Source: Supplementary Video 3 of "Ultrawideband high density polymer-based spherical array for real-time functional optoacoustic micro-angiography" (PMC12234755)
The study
The authors build a 512-element spherical ultrasound detector from PVDF film for optoacoustic imaging, in which laser pulses absorbed by blood generate ultrasound that is reconstructed into 3D images. They test it on phantoms, human skin and the mouse brain.

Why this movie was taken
It is part of the test of time-resolved spectroscopic imaging. Cerebral vessels of an 8-week-old female athymic nude mouse are imaged through intact scalp and skull. The inhaled gas is switched between normoxia (medical air, 20% O2) and hyperoxia (100% O2) every 2 min, for 12 min in total; a label in the frame names the gas condition. Five wavelengths (700-850 nm) are cycled and unmixed into oxy-haemoglobin (HbO) and deoxy-haemoglobin (HbR), one dataset per 0.5 s. Red is probably HbO and blue HbR, but no colour key is given. There is a single panel, with vessels masked by a vesselness filter. Scale bar 0.5 mm. No clock is printed, and the time per movie frame is not stated.

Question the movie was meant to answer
Does the haemoglobin signal in cerebral vessels depend on the breathing gas, and if so where and how quickly?

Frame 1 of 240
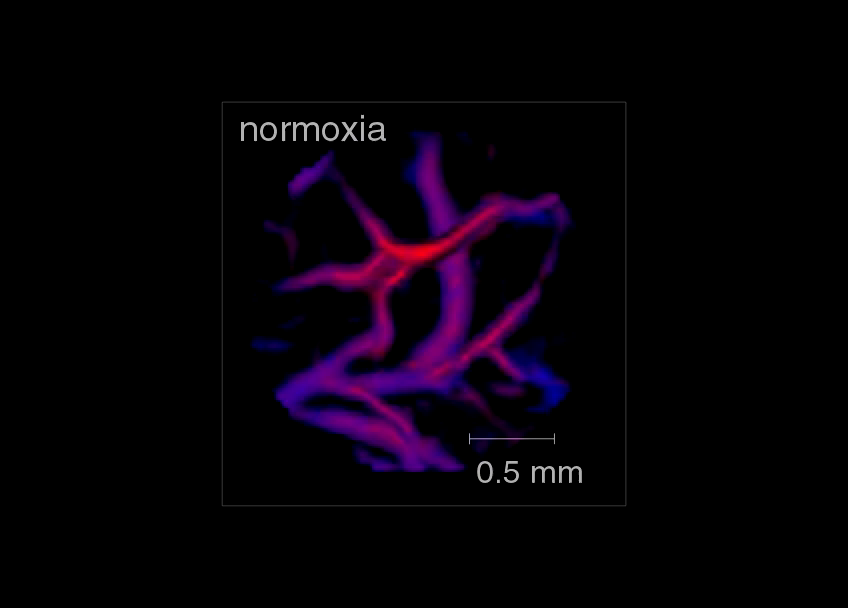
These are blood vessels in a living mouse head, probably mostly on the cortical surface, although scalp vessels could also contribute because the imaging passes through intact skin and skull. Red cells supply the contrast: their haemoglobin absorbs the laser pulses, and its spectrum changes with bound oxygen. Arteries deliver nearly saturated blood, tissue takes up oxygen mainly across capillaries and small arterioles, and veins collect blood richer in HbR.

The gas switch tests this balance. In a well-ventilated animal breathing air, arterial haemoglobin is already almost full, so pure oxygen mostly adds dissolved oxygen to plasma. Tissue then draws less from haemoglobin, and the larger saturation rise is expected in veins. Hyperoxia can also constrict cerebral arteries.

Now, under normoxia, the vessels already differ in oxygenation. A branching vessel that crosses a broad trunk is strongly HbO-weighted, as are several thin branches, which fits arteries. The trunk, nearly 0.2 mm wide, and the large vessels near its lower end carry a more even HbO/HbR mixture, which suggests veins; a patch at the edge of the network is mostly HbR. These identities are provisional, since flow direction is unseen, the HbO/HbR assignment is inferred, and depth-dependent light absorption can bias unmixing. This frame is the baseline.

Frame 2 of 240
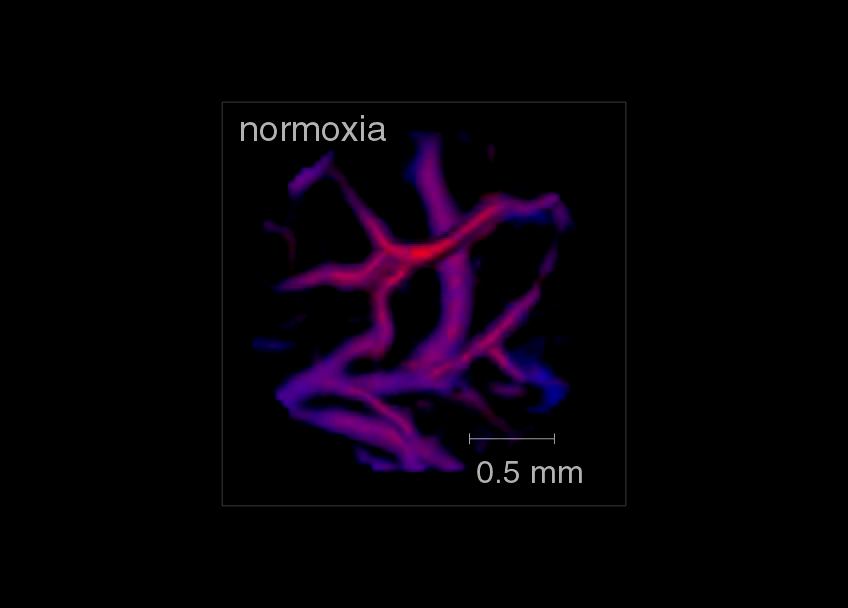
The cortex appears to be in steady oxygen balance on air: the vessels keep their branching, calibre and ranking by oxygenation, with the crossing branch still the most HbO-weighted, the broad trunk still mixed and the patch at the network's edge still mostly HbR. If each frame is one 0.5 s dataset, the 240 frames cover 2 min and are an excerpt of the 12 min recording. In rodent cortex, blood typically needs roughly a second to cross the microcirculation, so much of the blood now in the large veins may have been unloading oxygen in the capillaries when the movie began. Two successive frames therefore show mainly how repeatable the measurement is; they say little yet about slower changes in delivery and extraction.

The HbO signal is slightly weaker along parts of the presumed artery, and a narrow segment of a thin branch is fainter. With the gas unchanged and no calibre change, these differences are best treated as measurement flicker, although small fluctuations in flow or breathing cannot be excluded. They give a first idea of how large a gas response must be to count.

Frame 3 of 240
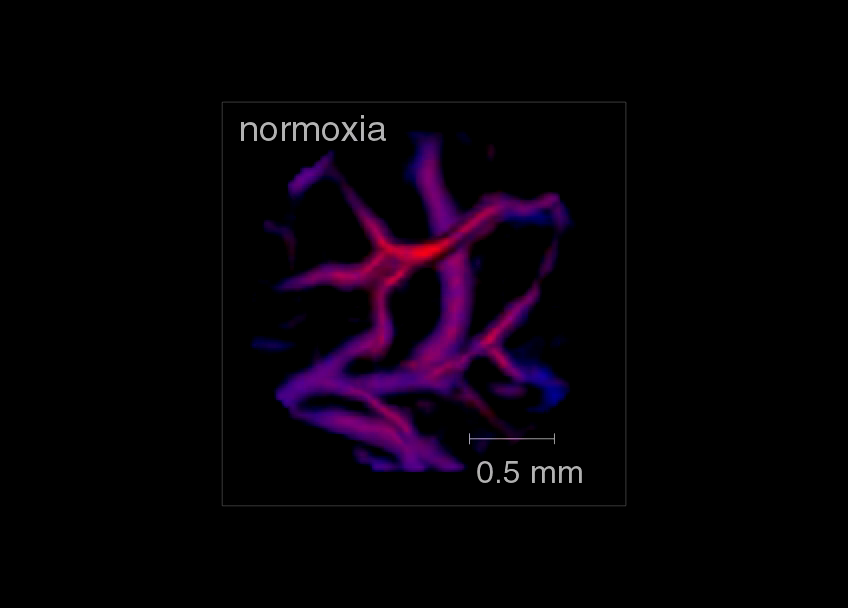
The cortical circulation is still in its air-breathing steady state: no vessel visibly widens, narrows or changes its oxygenation rank. HbO weighting recovers slightly in the presumed artery where it crosses the trunk, so the small dip noted earlier was not the start of a trend.

The largest difference is in the thin forked vessel beside the trunk. HbO weighting rises at the fork and along the short limb leading to the HbR-rich patch, but the segment between fork and trunk becomes fainter and more mixed. A real change in the saturation of the blood supplying this vessel should pass through connected segments within a second or so and shift them the same way. Opposite shifts in neighbouring segments therefore point to measurement noise, probably strongest in thin vessels with weak signals, though a local change in red-cell flow is not ruled out. A convincing gas response should be sustained and coordinated along whole vessels.

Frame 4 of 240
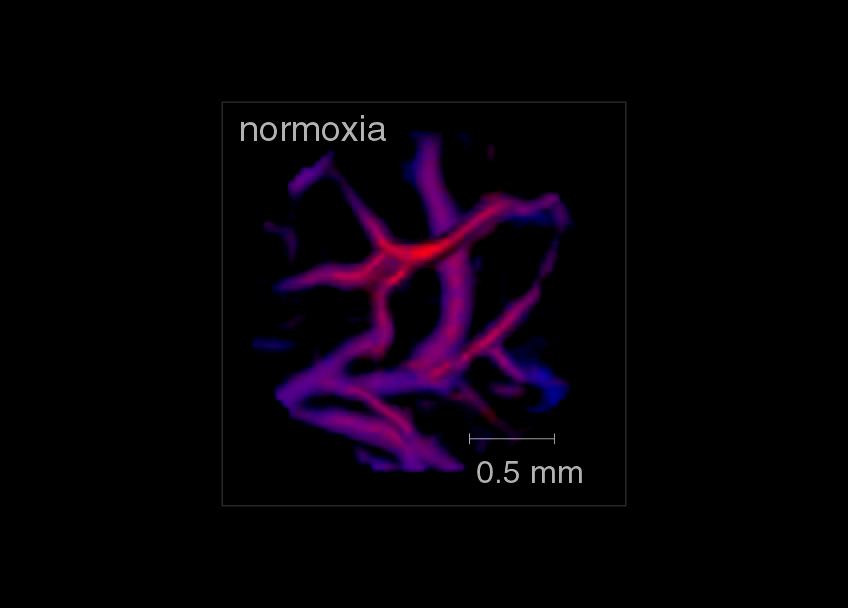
The cortical circulation remains in its air-breathing balance, and the forked vessel now reverses its earlier shifts: the segment between fork and trunk regains HbO weighting, while the limb toward the HbR-rich patch becomes more mixed. Blood oxygenation is unlikely to swing in opposite directions in connected segments, so this strengthens the case for measurement noise. The presumed artery and its side branch look slightly richer in HbO, but no more than the flicker already seen, and the trunk is steady.

The stable pattern raises a question about one limb below the artery's branch point. It stays mixed and becomes more HbR-weighted toward the large presumed vein that it appears to join. A direct artery-to-vein connection of this size would be unusual in healthy cortex, so this limb is probably a venous tributary passing above or below the artery and overlapping it in projection. If so, it should respond to oxygen with the veins.

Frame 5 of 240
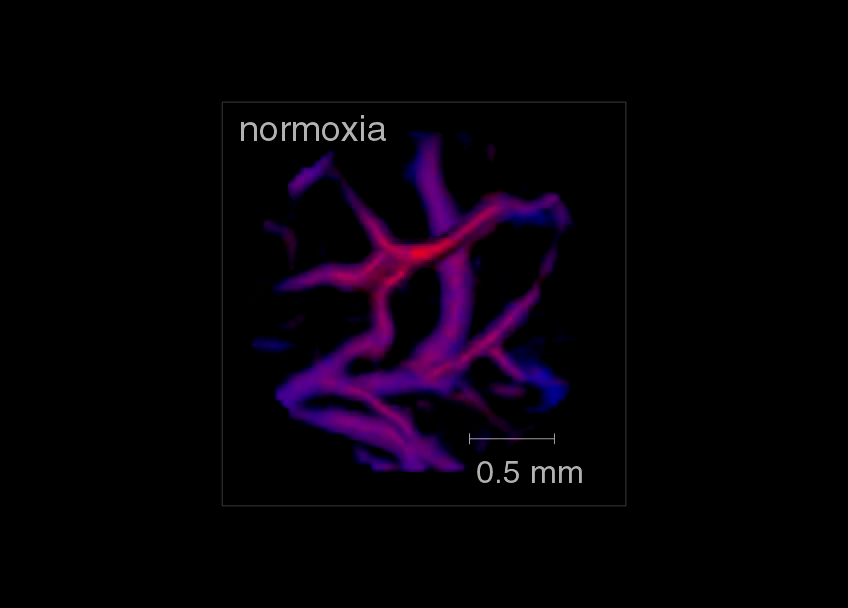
The cortical circulation is still in its air-breathing balance, with no vessel changing calibre or its place in the oxygenation ranking. HbO weighting slips slightly in almost every vessel at once: most in the presumed artery, the main length of the forked vessel and the trunk, and by less in its side branches, the lowest large vein and the large-vein junction. Only the segment linking trunk and junction and the limb toward the HbR-rich patch hold level.

A brief dip in arterial saturation, for instance from uneven breathing under anaesthesia, could lower arteries and veins together only if frames were several seconds apart. At about 0.5 s per frame, the roughly one-second passage from artery to vein should leave the veins a frame or two behind, and no such lag appears. A small fluctuation in laser energy at one wavelength, or breathing motion between wavelengths, shifts the unmixing everywhere at once and fits better. The dip is within earlier flicker, so a gas response will have to persist as well as be shared between vessels.

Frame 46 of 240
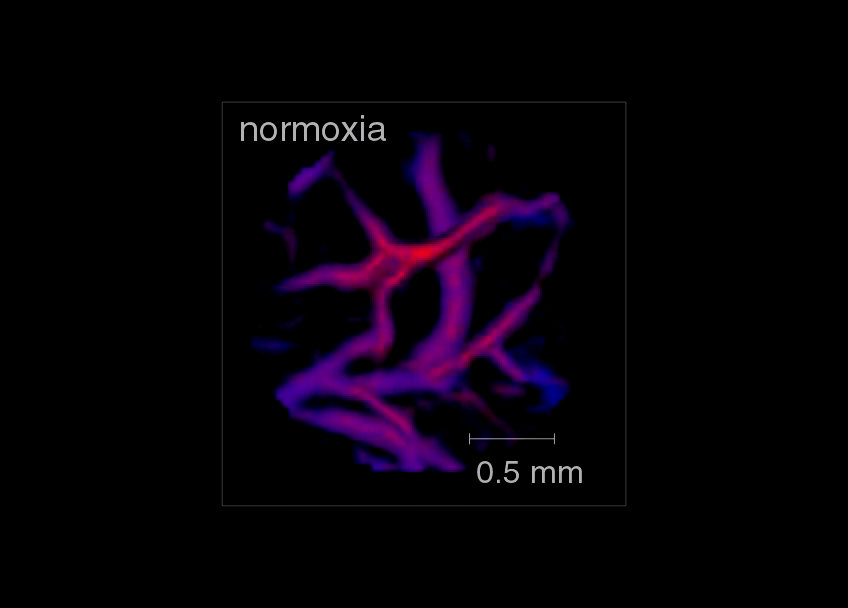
The cortical circulation still shows its air-breathing oxygen balance: every vessel keeps its calibre and oxygenation rank. The presumed artery is slightly richer in HbO around its branch point, but the limb toward the HbR-rich patch is more mixed, so there is no lasting coordinated change.

Over the ten or so frames before this one, however, nearly the whole network repeatedly shifts toward HbR for a single frame and recovers, most clearly at frames 36, 40 and 44, with artery, trunk and large veins moving together. HbR rises about as much as HbO falls, so the mixture changes while the total haemoglobin signal stays nearly constant. At 0.5 s per frame these dips are 2 s apart, a spacing that could be a slow breathing rhythm, or a faster one caught at the same phase by the sampling. Breaths could do this by moving the head between the wavelengths of one dataset; true desaturation is less likely, because veins should follow the artery rather than move with it. Laser-energy fluctuation remains possible. A gas response must therefore outlast such swings, not merely be shared between vessels.

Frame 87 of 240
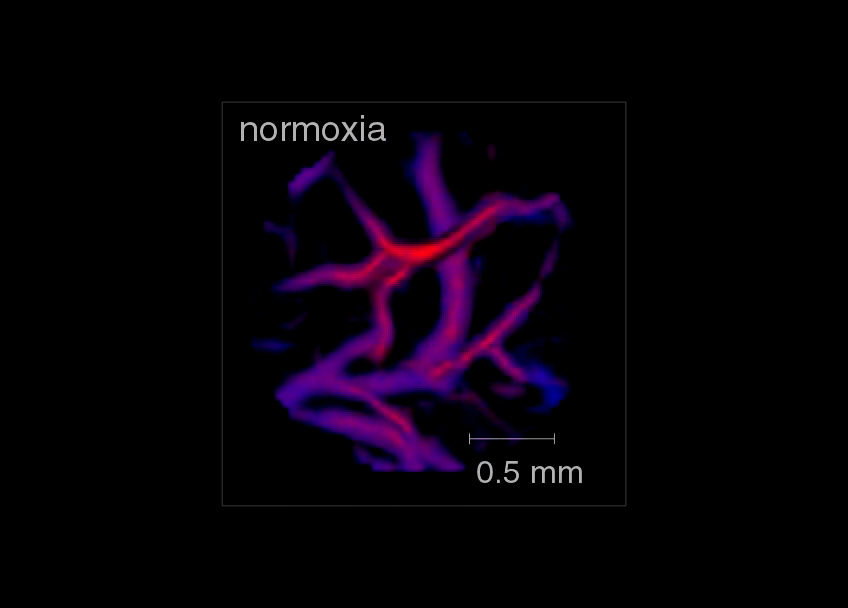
The cortex is still in its air-breathing oxygen balance: the gas label reads normoxia throughout this interval, the presumed artery remains the most HbO-weighted vessel, the trunk and large presumed veins stay mixed, and no vessel visibly changes calibre. The level to which the vessels return is the same as at the start of the movie.

The artery is slightly richer in HbO at its branch point, and so is the limb toward the HbR-rich patch; the large veins barely differ, so nothing here resembles a venous response to oxygen.

The brief network-wide shifts toward HbR continue at first with the same regular spacing, at frames 48, 52 and 56, and are strongest at frame 48, where even the artery becomes mixed. They then become rarer and irregular; a weak one just before this frame largely reverses in a single frame, in artery and veins together. If frames are 0.5 s apart, that is probably faster than blood crosses from artery to vein, favouring breathing motion or laser fluctuation over a saturation dip. The fading of a regular rhythm would suit a change in breathing pattern, but respiration was not displayed.

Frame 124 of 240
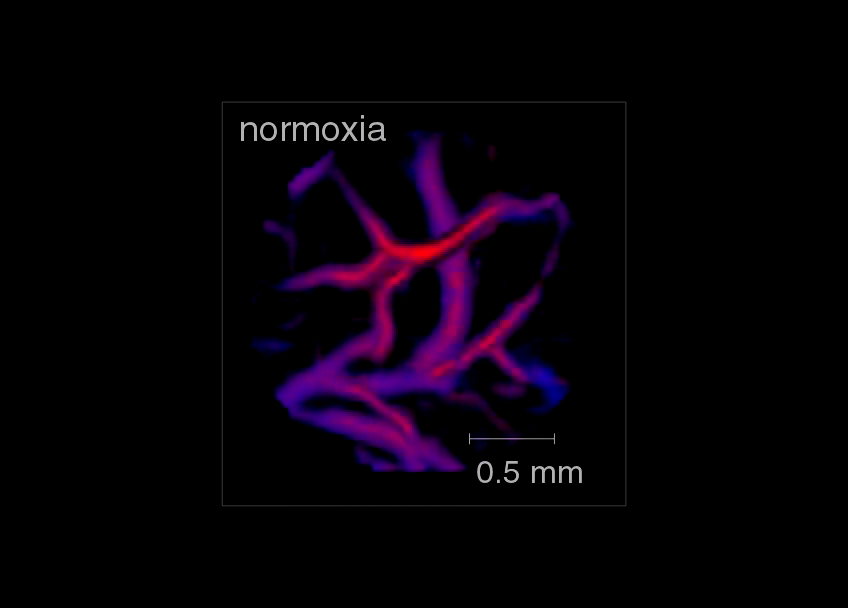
The cortical circulation is in the same air-breathing oxygen balance as before. The presumed artery again stands out as HbO-rich, the trunk and large presumed veins stay mixed, and the patch at the network's edge remains mostly HbR. The forked vessel is slightly richer in HbO at its fork, but no vessel visibly changes calibre and the difference is within flicker.

The network-wide swings recur in both directions. At frames 89 and 113 vessels jump toward HbO, and at 113 the trunk looks almost as HbO-rich as the artery for a single frame. Just before the present frame, artery and veins shift toward HbR together over two frames, then regain HbO over about three. A breathing pause could lower saturation, but on air nothing should fill a large vein with oxygenated blood and empty it again within a frame or two. The upward jumps therefore favour breathing motion or laser fluctuation as the common cause, though the slower recovery of the last dip leaves a real saturation change possible there. Because the swings occur without a change of gas label, they are not evidence of a response to oxygen. A response should shift the level to which the vessels return, and under air that level is reproducible.

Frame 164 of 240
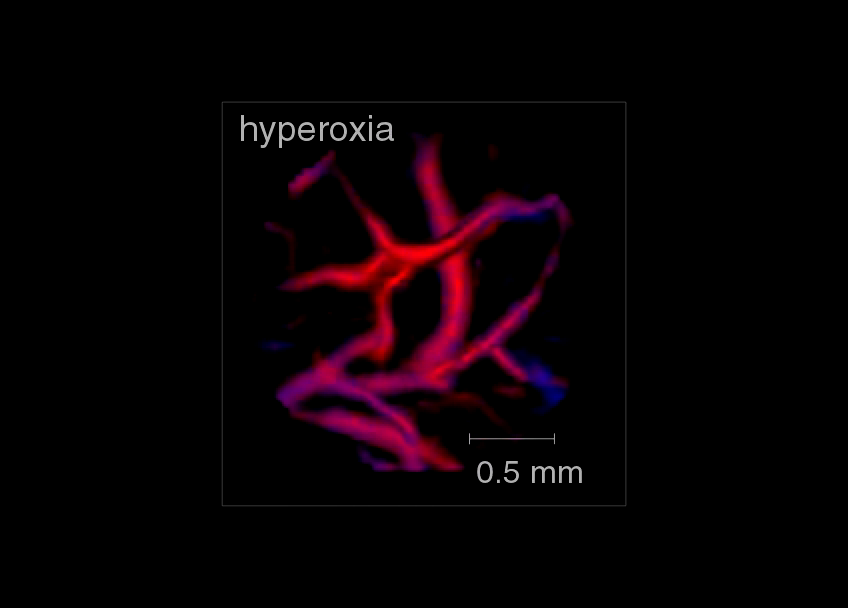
The gas changes to pure oxygen, and the vessels respond with a lasting rise in HbO, the first change to meet the test for a gas response. The label switches at frame 145. The trunk and the connected large presumed veins begin to rise at about frame 149, roughly 2 s later if frames are 0.5 s apart; the artery's side branches and the forked vessel follow only from about frames 157-163. By now the side branches have caught up, and the thin vessel over the large veins also gains. The HbR signal of the edge patch begins to fall.

Less unloading of haemoglobin, because dissolved oxygen meets part of tissue demand, predicts a large venous rise: in human retina, oxygen raises venules from 51 to 76% but arterioles only from 92 to 95% (PMC4456093). Fresh oxygen should nevertheless reach arteries first. A vein-first order, and the large gain in branches of a presumed artery, therefore cast doubt on some vessel identities; scalp vessels or unmixing bias could also contribute. The limb below the artery's branch point responds between the two groups.

One caution precedes the switch: at frame 140 the whole network steps toward HbR, with only partial recovery, so part of the first rise may be recovery.

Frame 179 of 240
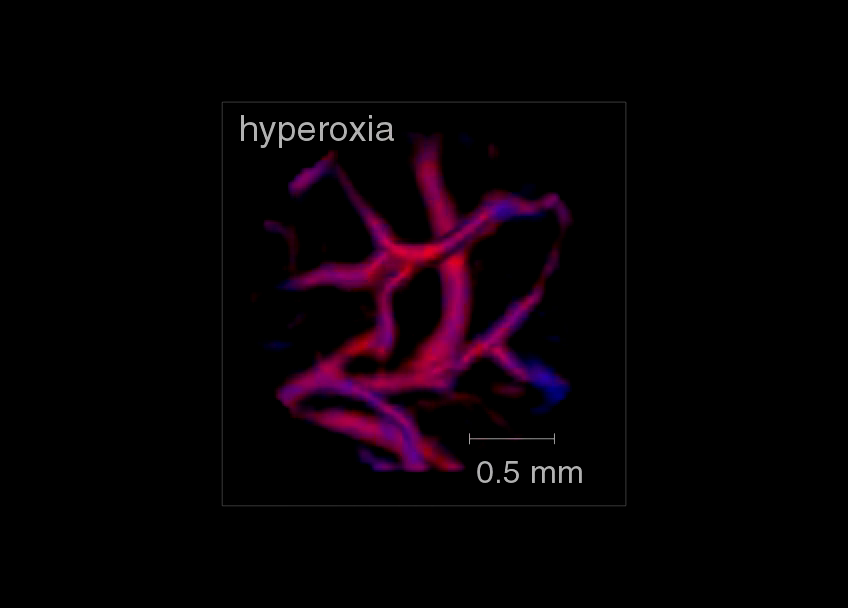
Under oxygen, the network was still gaining HbO until just before this frame: the trunk and large presumed veins rose well above their level at frame 164, and the forked vessel and the thin vessel over the large veins also gained. The artery's core, already close to the display's ceiling, had little room to rise. The HbR signal of the edge patch has fallen by about a third from its level on air while its HbO stays weak, so this region also responds, although it remains HbR-rich. This fits an oxygen-sparing response that is still building, broken by single-frame dips at frames 166 and 172.

Now artery and veins lose HbO weighting together within one frame, much more strongly, without visible narrowing, so the swing seen under air recurs under oxygen. A healthy animal breathing pure oxygen carries a large reserve above haemoglobin saturation, so a brief breathing pause should hardly desaturate its arteries. The strong arterial drop with no venous lag therefore favours breathing motion or laser fluctuation over true deoxygenation. Whether the veins recover will show if the oxygen response persists.

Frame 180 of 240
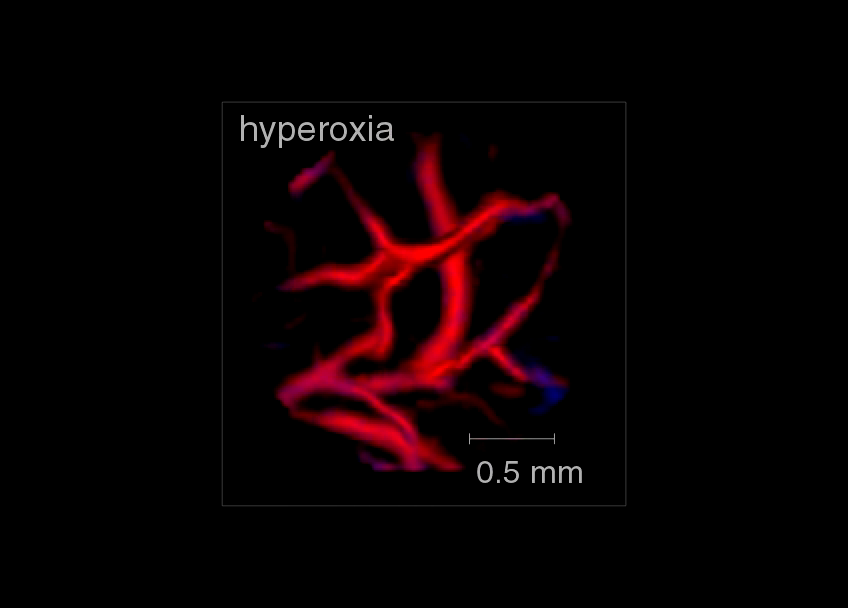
The venous response to oxygen has outlasted the dip: the trunk and most of the large presumed veins return to strong HbO weighting, well above their level on air, so the cortex is probably still drawing less oxygen from haemoglobin. The junction of the large veins remains more mixed, and the core of the edge patch stays HbR-rich.

The recovery takes one frame and is shared by artery, side branches, veins and forked vessel, with no visible widening. Together with the equally abrupt onset, this strengthens the case for motion or laser drift, since blood refilling the network should normally raise the artery before the veins.

The trunk now nearly matches the artery. In rodents breathing oxygen, venous saturation rises but usually stays below arterial, so the match probably reflects display range or unmixing bias and should not be read as equal saturation. The limb below the artery's branch point also becomes HbO-rich, but a shift shared by all vessels cannot tell whether it is venous.

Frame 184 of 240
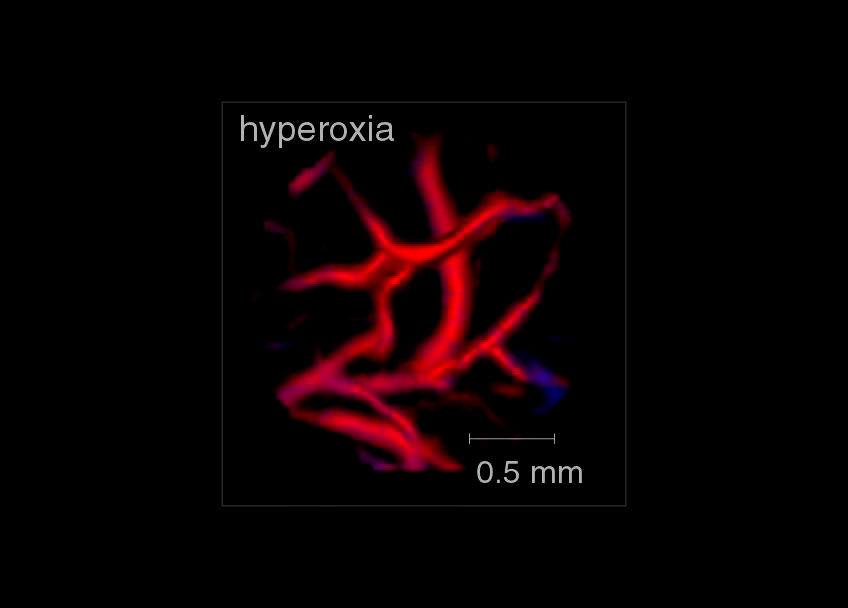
The veins are holding their oxygen-sparing state: the trunk stays strongly HbO-weighted throughout this interval, and most of the large presumed veins stay well above their air level. After the abrupt dip and recovery, this stable level suggests a continuing balance in which dissolved oxygen probably still meets part of the cortex's demand. The junction of the large veins remains mixed and the edge patch HbR-rich.

The forked vessel regains HbO weighting around its fork, while the thin vessel over the large veins becomes slightly more mixed. The presumed artery briefly dips near the middle of its crossing segment, but the trunk does not follow. These unmatched shifts are within local flicker.

The trunk looks slimmer than on air, but this is not evidence of constriction: its HbR-weighted flanks have faded, while its HbO profile keeps a width of about 0.13 mm. Oxygen can narrow cerebral arteries, yet the artery's HbO profile does not narrow either. A change of a few percent would probably be too small to resolve in these masked vessels, so a modest effect on flow remains possible.

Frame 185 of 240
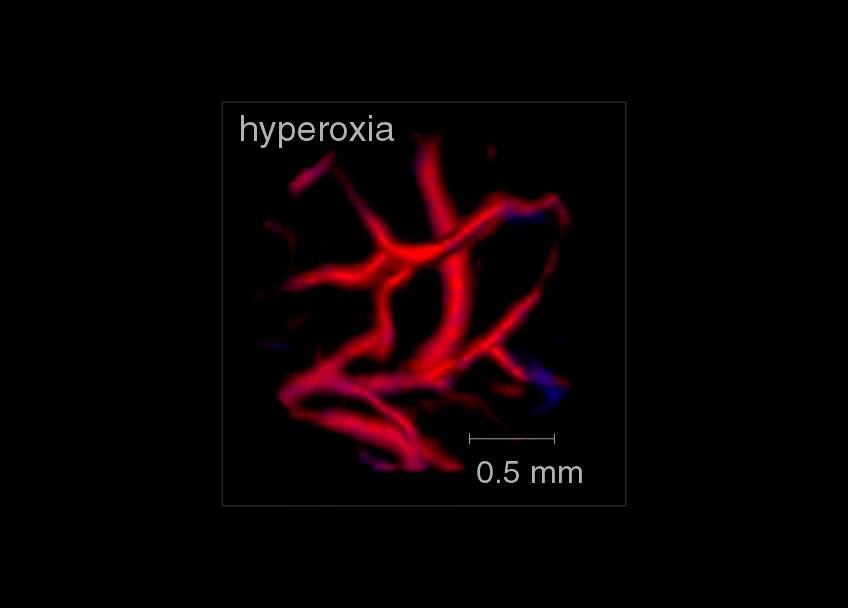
The cortex remains in its oxygen-sparing state: the trunk and large presumed veins are still well above their level on air, and no vessel visibly changes calibre. HbO weighting slips slightly in the lower trunk, the segment linking it to the junction of the large veins, the lowest large vein and the thin vessel over it, while the presumed artery's core barely changes.

A venous fall with a steady artery is what slightly greater oxygen extraction or slower flow would produce. However, the outer ends of the artery's thin branches also become more mixed, so the shift is not purely venous. The artery's core may also look steady only because its signal is near the display's ceiling, where a small shared drop would be hidden. As the change spans one frame and is within earlier flicker, it is not evidence that the oxygen response is fading; only a continued venous decline would suggest that.

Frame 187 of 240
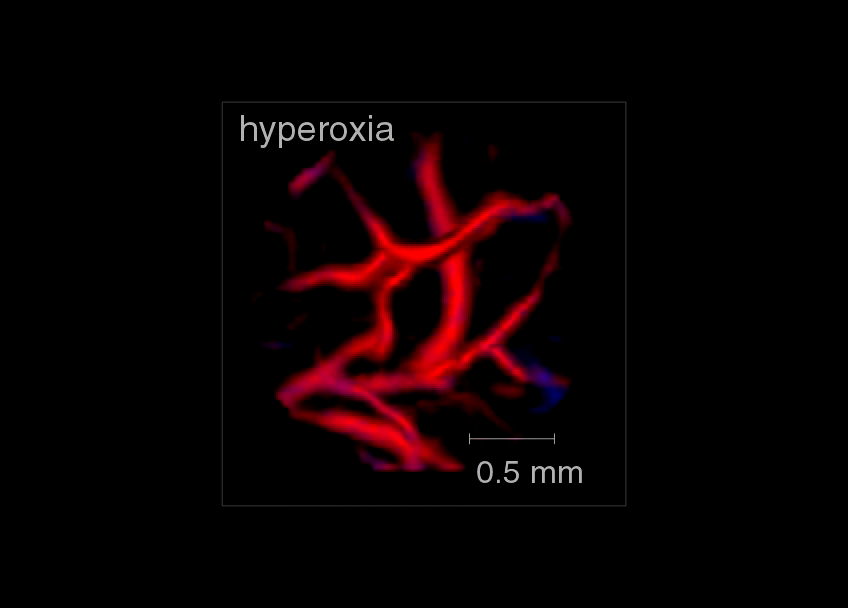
The cortex is still sparing haemoglobin-bound oxygen. The slight venous slip did not continue: the lower trunk and lowest large vein regain HbO weighting over two frames, and the segment linking the trunk to the large-vein junction recovers a little. A waning response, through rising extraction or falling flow, should have carried these veins further toward HbR, so that reading is weakened. The junction stays more mixed than the trunk, and the edge patch stays HbR-rich.

In the intervening frame, the forked vessel shifts toward HbR at its fork and largely recovers in the next, while its segment next to the trunk gains HbO. Local oxygen uptake is unlikely to desaturate one stretch so briefly while the connected stretch shifts the other way, so noise in this thin vessel remains the likeliest cause. The presumed artery also dips briefly near its branch point, but no vessel visibly changes calibre.

